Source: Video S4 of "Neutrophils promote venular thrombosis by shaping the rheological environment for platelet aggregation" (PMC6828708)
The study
The authors use in vivo microscopy of the cremaster muscle of anaesthetised mice, microfluidic channels and flow simulation to ask how platelets, leukocytes and local blood flow interact in small vessels.

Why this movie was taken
It shows platelets in one postcapillary venule of a wild-type mouse (venules studied were 30-50 µm wide) during light-induced injury. FITC-dextran (150 kDa) is injected into the blood and excited continuously at 488 nm over the whole field, which both images the vessel and injures it. Injury begins with the video. Greyscale, single panel; bright signal is presumably the dextran, with no separate cell label stated. Fixed white arrows mark platelets chosen by the authors. The clock (h:min:s) runs from 00:00:01 to 00:03:35. No scale bar. LPS or control pretreatment is not stated.

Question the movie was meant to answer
What do platelets look like, and how do they behave, in the venule during the injury?

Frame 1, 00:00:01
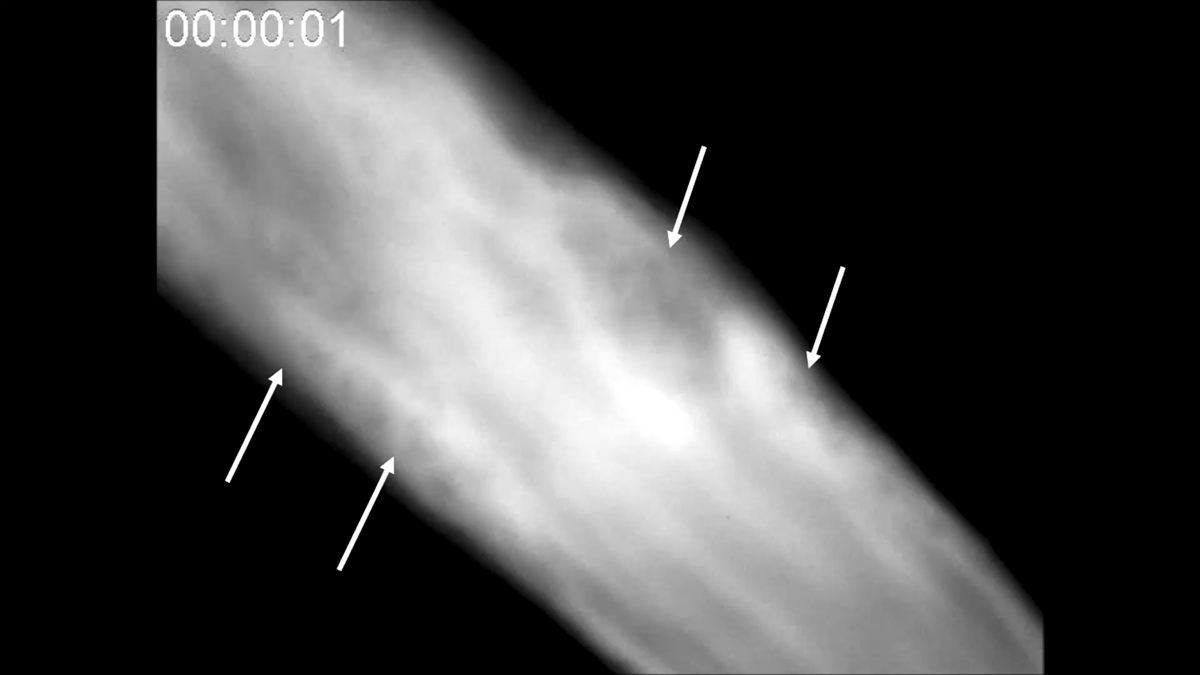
This postcapillary venule drains blood from the cremaster muscle through a tube of endothelium, which normally keeps platelets from adhering through nitric oxide, prostacyclin and its glycocalyx. Red cells tend to travel in the core and push platelets and leukocytes toward the wall, where slow venular flow favours contact. The experiment tests that barrier: excited FITC-dextran is thought to generate reactive oxygen species in the plasma that disturb the endothelium, probably letting von Willebrand factor capture platelets. P-selectin may take part, although light/dye thrombosis in mouse cremaster venules has been reported not to depend on it (work cited in PMC3401143).

At one second, the lumen is still broadly open and filled with bright plasma, with no large occluding thrombus. The tissue outside the wall is displayed as uniform black, so this movie cannot show whether dextran leaks. Blood cells exclude dextran and so appear as shadows; the lengthwise streaks are probably red cells and plasma smeared by flow during the exposure.

Darker, uneven patches already lie along both walls near the authors' arrows. They could be platelets near or on the endothelium, but the larger shadow beneath the upper arrow spans roughly a quarter of the lumen, closer to a leukocyte or cell cluster than one platelet. One frame cannot separate adherent cells from passing ones.

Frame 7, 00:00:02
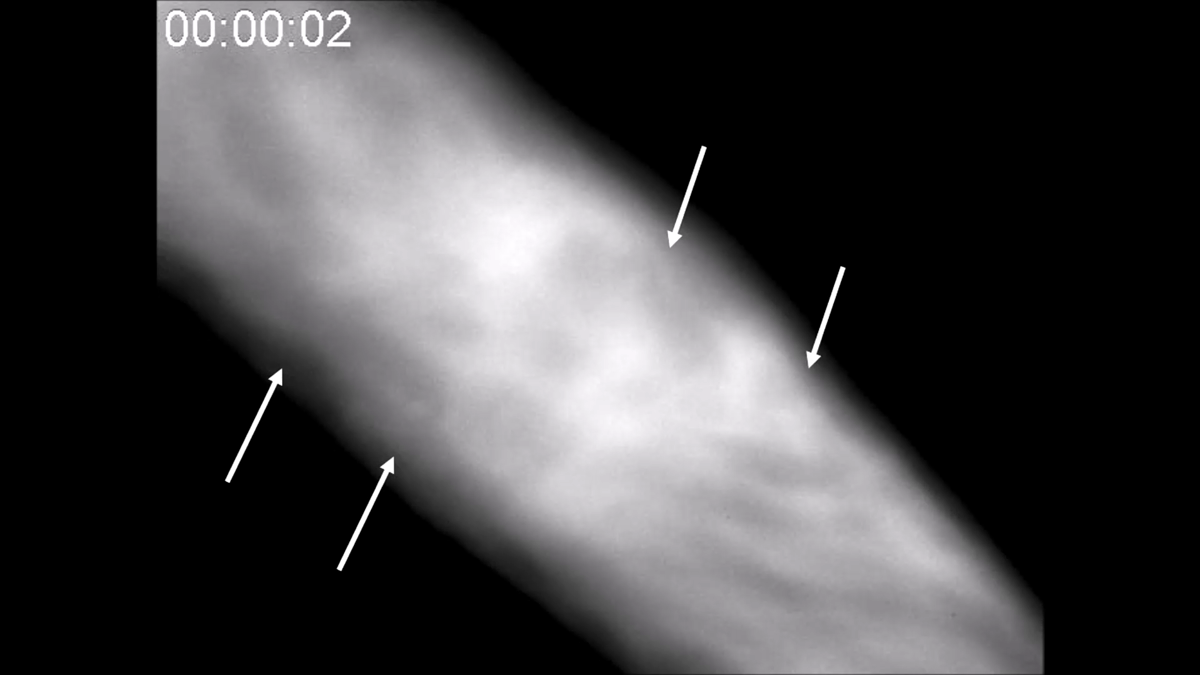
Blood is still moving through the venule: within one second the red cells and plasma gaps have rearranged across most of the lumen. The long streaks have given way to mottled shadows, with short oblique bands farther along the vessel, probably groups of red cells. Flow direction and speed cannot be read from two frames, because cells may travel far between them.

Near the upper arrow, a weaker shadow remains beside a bright plasma pocket in almost the same place. A slow or attached leukocyte or cell cluster could explain this, but so could a chance repeat in passing cells. The small patches along the opposite wall have blurred into a broader dim margin. A slight focus shift could cause that, so it shows neither platelet detachment nor accumulation.

No growing thrombus or clear dextran leak is visible. One further second of light is probably too short for the injured endothelium to have recruited many platelets.

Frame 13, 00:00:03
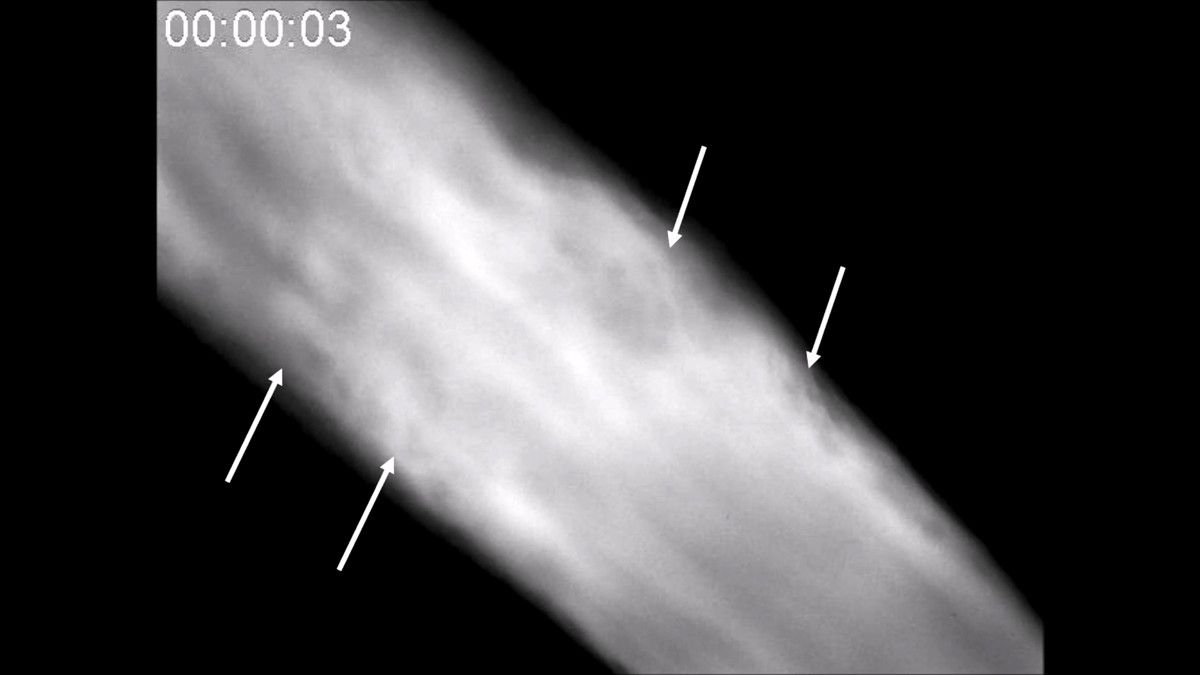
Platelet-sized bodies lie along both walls of the venule while blood keeps streaming past. The lumen again shows long axial smears of red cells and plasma, whereas small dark patches have sharpened at the margins, most clearly just beyond the lower arrow on each side. Their return near the sites seen at one second favours the focus shift suggested earlier over platelet loss and re-accumulation. Some platelets may therefore already be tethered, perhaps through GPIb binding to von Willebrand factor, but rolling cells or endothelial relief could look similar.

Beneath the upper arrow, a rounded, mottled shadow now appears in a third sampled second, which makes a slow or adherent leukocyte or cell cluster more likely than a chance repeat. Dim bulges indent the plasma along that same wall, probably attached cells or protruding endothelium. The lumen remains open, with no clear thrombus growth or dextran leak.

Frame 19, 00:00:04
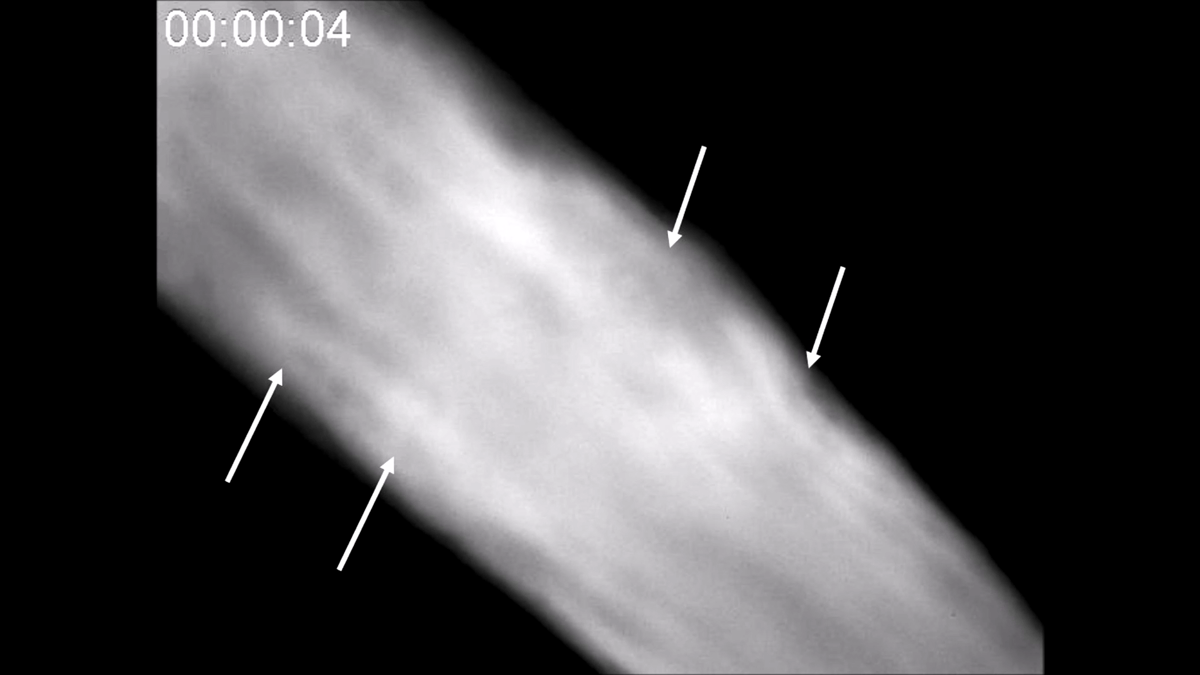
Some cells at the wall hold their positions while the bloodstream is replaced around them, which is the behaviour expected of tethered platelets. Beside the arrow nearer the vessel's upper-left end on the lower wall, two small dark patches sit almost where they were a second ago, although the red-cell and plasma pattern next to them has changed completely. Freely carried cells would probably have moved on, so adhesion or very slow rolling is more likely; fixed endothelial relief remains possible. The tethering could predate the light, since surgical preparation alone can activate venular endothelium.

Beneath the first upper-wall arrow, the rounded shadow has become a vaguer dim patch nearer the wall. This weakens my case for one firmly attached leukocyte: a rolling cell, a cluster changing shape or a different passing cell would also fit. The smooth indentation upstream on that wall persists, pointing to a fixed feature such as endothelium or attached cells. Plasma still fills the lumen, with no clear thrombus growth or leak.

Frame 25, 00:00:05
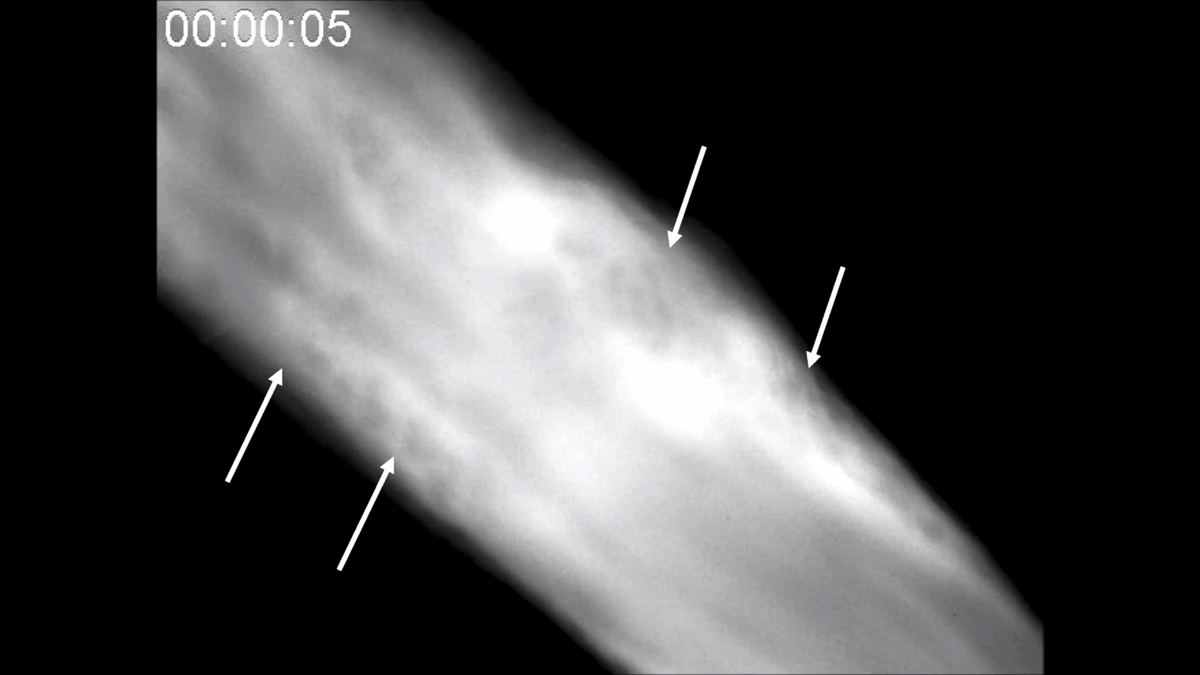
Red cells have redistributed within the venule, leaving pools of nearly cell-free plasma on either side of the mottled shadow beneath the first upper-wall arrow. Dextran shines most strongly in these pools and in a band running along the wall past the second arrow, while the neighbouring core is evenly dim, probably from densely packed, moving red cells. A cell or cluster protruding from the wall could deflect red cells and shelter plasma this way, though a passing plasma gap would look similar. Because the shadow has returned to nearly the same place, I weakened the case for a slow or adherent leukocyte or cluster too much at four seconds.

On the opposite wall, platelet-sized dark bodies now form a clearer row between the two arrows and just beyond. Some match earlier patches, supporting tethering; the others may be new arrivals or merely in better focus. No thrombus growth or dextran leak is evident.

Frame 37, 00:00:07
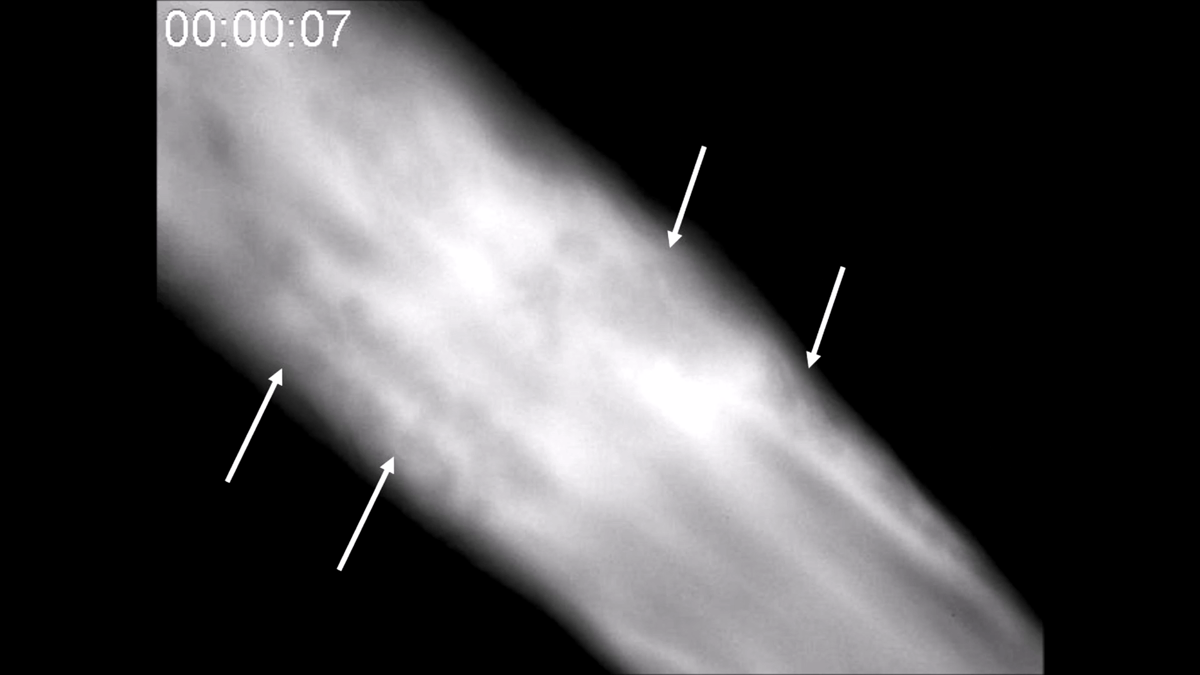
The venule was carried briefly sideways with its surrounding muscle, by roughly a fifth of its width at six seconds, and was back almost in register by seven. A cremaster twitch or breathing could do this, although a stage or focus adjustment is possible. It is not a vascular response to injury. While the vessel is displaced the fixed arrows miss their targets, but another depth of the lumen comes into view: a mottled mass with larger rounded bodies reaches across much of the vessel, and plasma collects on its far side. These could be cells attached to the near or far wall, though one second cannot exclude a passing group.

Once the vessel settles, the bright plasma pool beyond the shadow beneath the first upper-wall arrow is again in nearly the same place, while red-cell streaks have changed downstream of it, taking downstream to be past the second arrow. This favours plasma sheltered by attached cells over the passing gap I allowed at five seconds. A small rounded body on the other side of that shadow also seems to persist, consistent with a tethered cell, perhaps a platelet.

On the opposite wall, the platelet-sized row is blurrier, so defocus cannot be separated from detachment. The lumen remains open.

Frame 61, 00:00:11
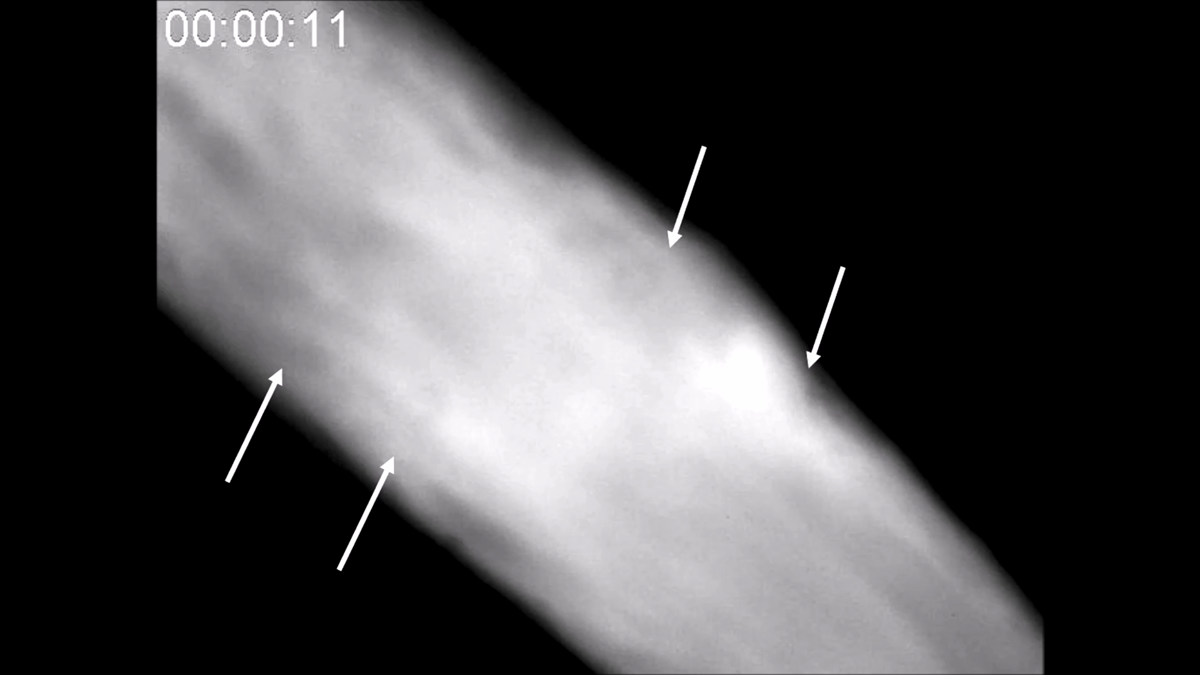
Cells beneath the first upper-wall arrow are probably held there while the bloodstream passes. A mottled patch, with the same small rounded body on its upstream side, kept its place through eight and ten seconds as the red-cell streaks changed, so tethered platelets or a leukocyte-platelet cluster fit best. By eleven seconds this detail has softened, as have other fine features along the vessel, pointing to defocus rather than detachment.

The plasma pool beyond the patch is less stable than I suggested at seven seconds: it largely faded at nine, then returned closer to the second arrow. Red cells probably wash through it intermittently, so its shelter is only partial.

On the opposite wall, small rounded bodies beside the arrow farther downstream were clear at ten seconds. A longer dark shape now lies at the wall just beyond them. It could be a passing red-cell group, a rolling leukocyte or a platelet aggregate; only persistence would indicate attachment. No lasting thrombus growth or dextran leak is evident.

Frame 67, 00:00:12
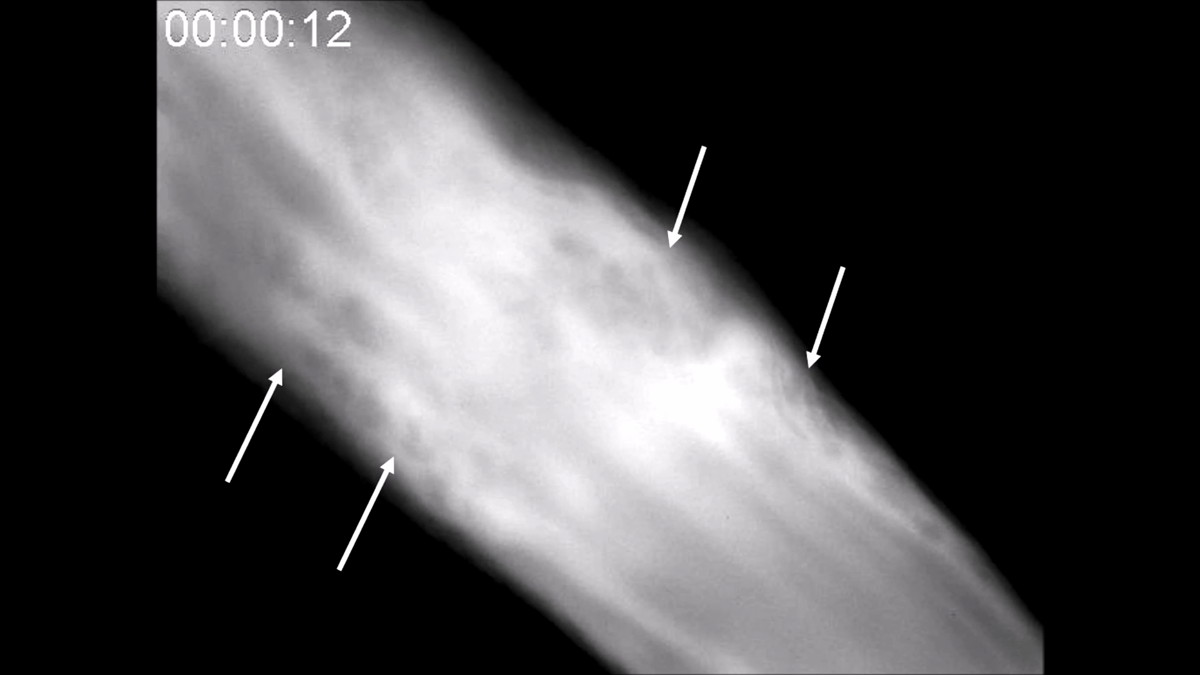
Platelet-sized cells have stayed at the venule wall through the blurred second, supporting the view that defocus, not detachment, hid them. Beneath the first upper-wall arrow, the mottled patch and its small upstream body reappear in nearly the same place, although red-cell streaks have changed around them. Several separate dark spots within the patch fit a loose group of platelets better than one smooth, round leukocyte, though a leukocyte carrying platelets remains possible.

On the opposite wall, small bodies again line the stretch between the arrows and just beyond. The long dark shape seen there at eleven seconds has gone, so it was probably a passing red-cell group or a rolling cell, not a firmly attached aggregate.

Past the second upper-wall arrow, small dark bodies and fine lines now hug the wall, perhaps tethered platelets or endothelial relief brought into focus. Plasma beside the mottled patch remains bright, and the venule shows no clear leak or occluding growth.

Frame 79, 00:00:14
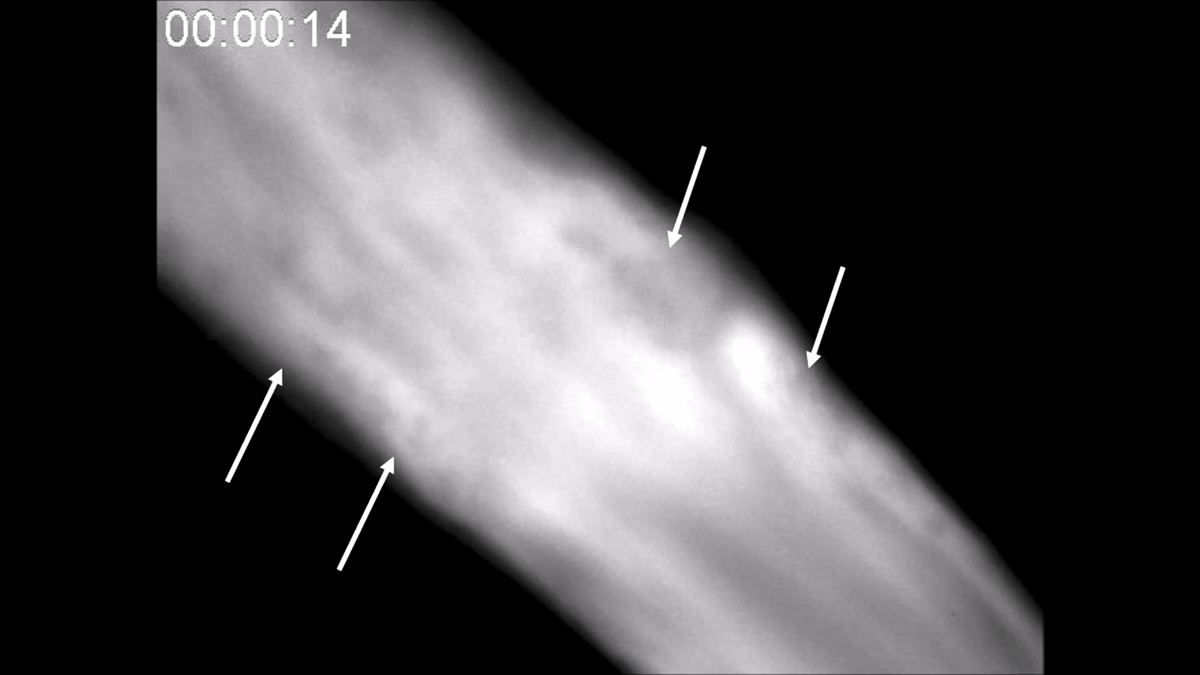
Plasma is probably being sheltered at the wall just beyond the cell patch under the first upper-wall arrow, as expected in the wake of something attached that turns red cells aside. A bright pocket between the two upper-wall arrows has stayed put for three successive seconds, tightening into a compact oval. The pool nearer the core changed shape and is now split from it by a dim strand, probably red cells slipping between them. This refines my "partial shelter" reading: protection seems best against the wall and weaker toward the stream.

The patch and its small upstream body keep their places, but the separate spots have merged into a smoother shadow. Packing of platelets could do this, yet fine detail has softened elsewhere too, so defocus is likelier. On the opposite wall, the two small bodies at the downstream arrow reappear after a blurred second, supporting tethering. Their upstream neighbours are fainter, which does not establish detachment. I see no clear thrombus growth or dextran leak.

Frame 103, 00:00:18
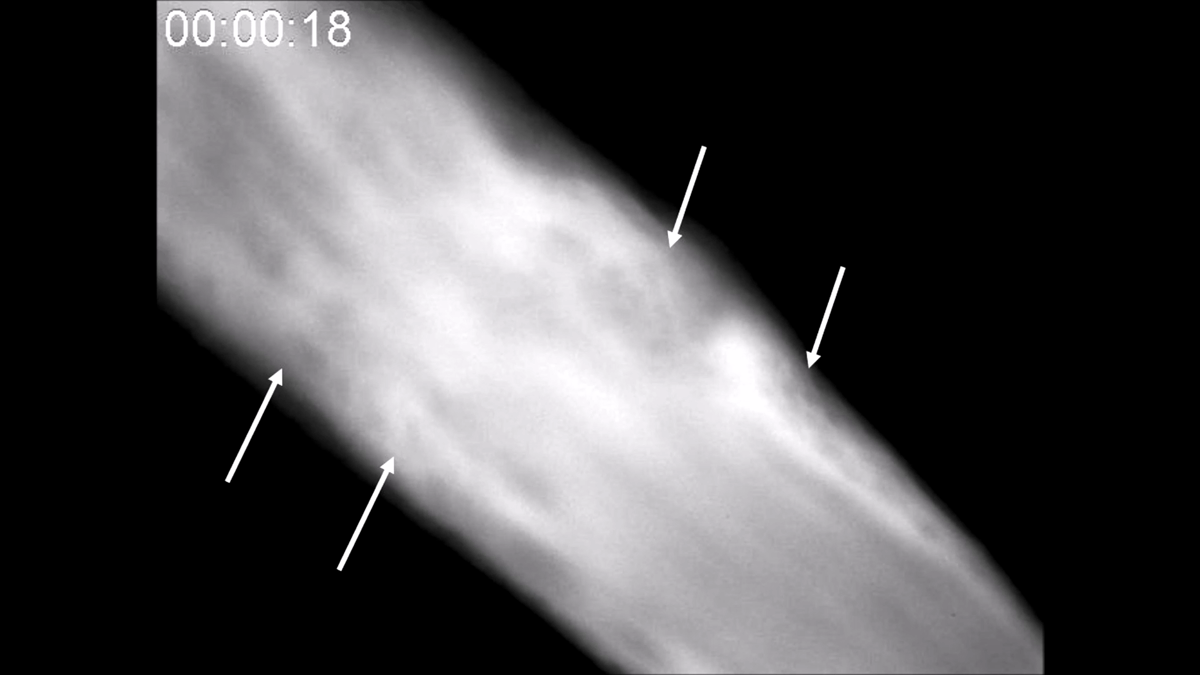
Plasma remains sheltered behind the cell patch under the first upper-wall arrow, and by eighteen seconds it trails away as a thin, bright, red-cell-poor layer past the second arrow. Dim, evenly packed red cells border this layer on the core side. Such a tail is expected where flow leaves an attached obstacle, supporting the assumed downstream direction, although it has appeared clearly only at this second and could be transient. The pocket at the wall persisted throughout, but its outer edge kept changing: it joined the core-side pool at fifteen seconds, so the dividing strand I described at fourteen was only momentary.

The patch regained its mottling from sixteen seconds without obvious enlargement, favouring defocus over platelet packing and fitting a loose, attached platelet group. Small bodies also sharpened again near the downstream arrow on the opposite wall, consistent with tethering rather than new recruitment. There is still no clear thrombus growth or dextran leak.

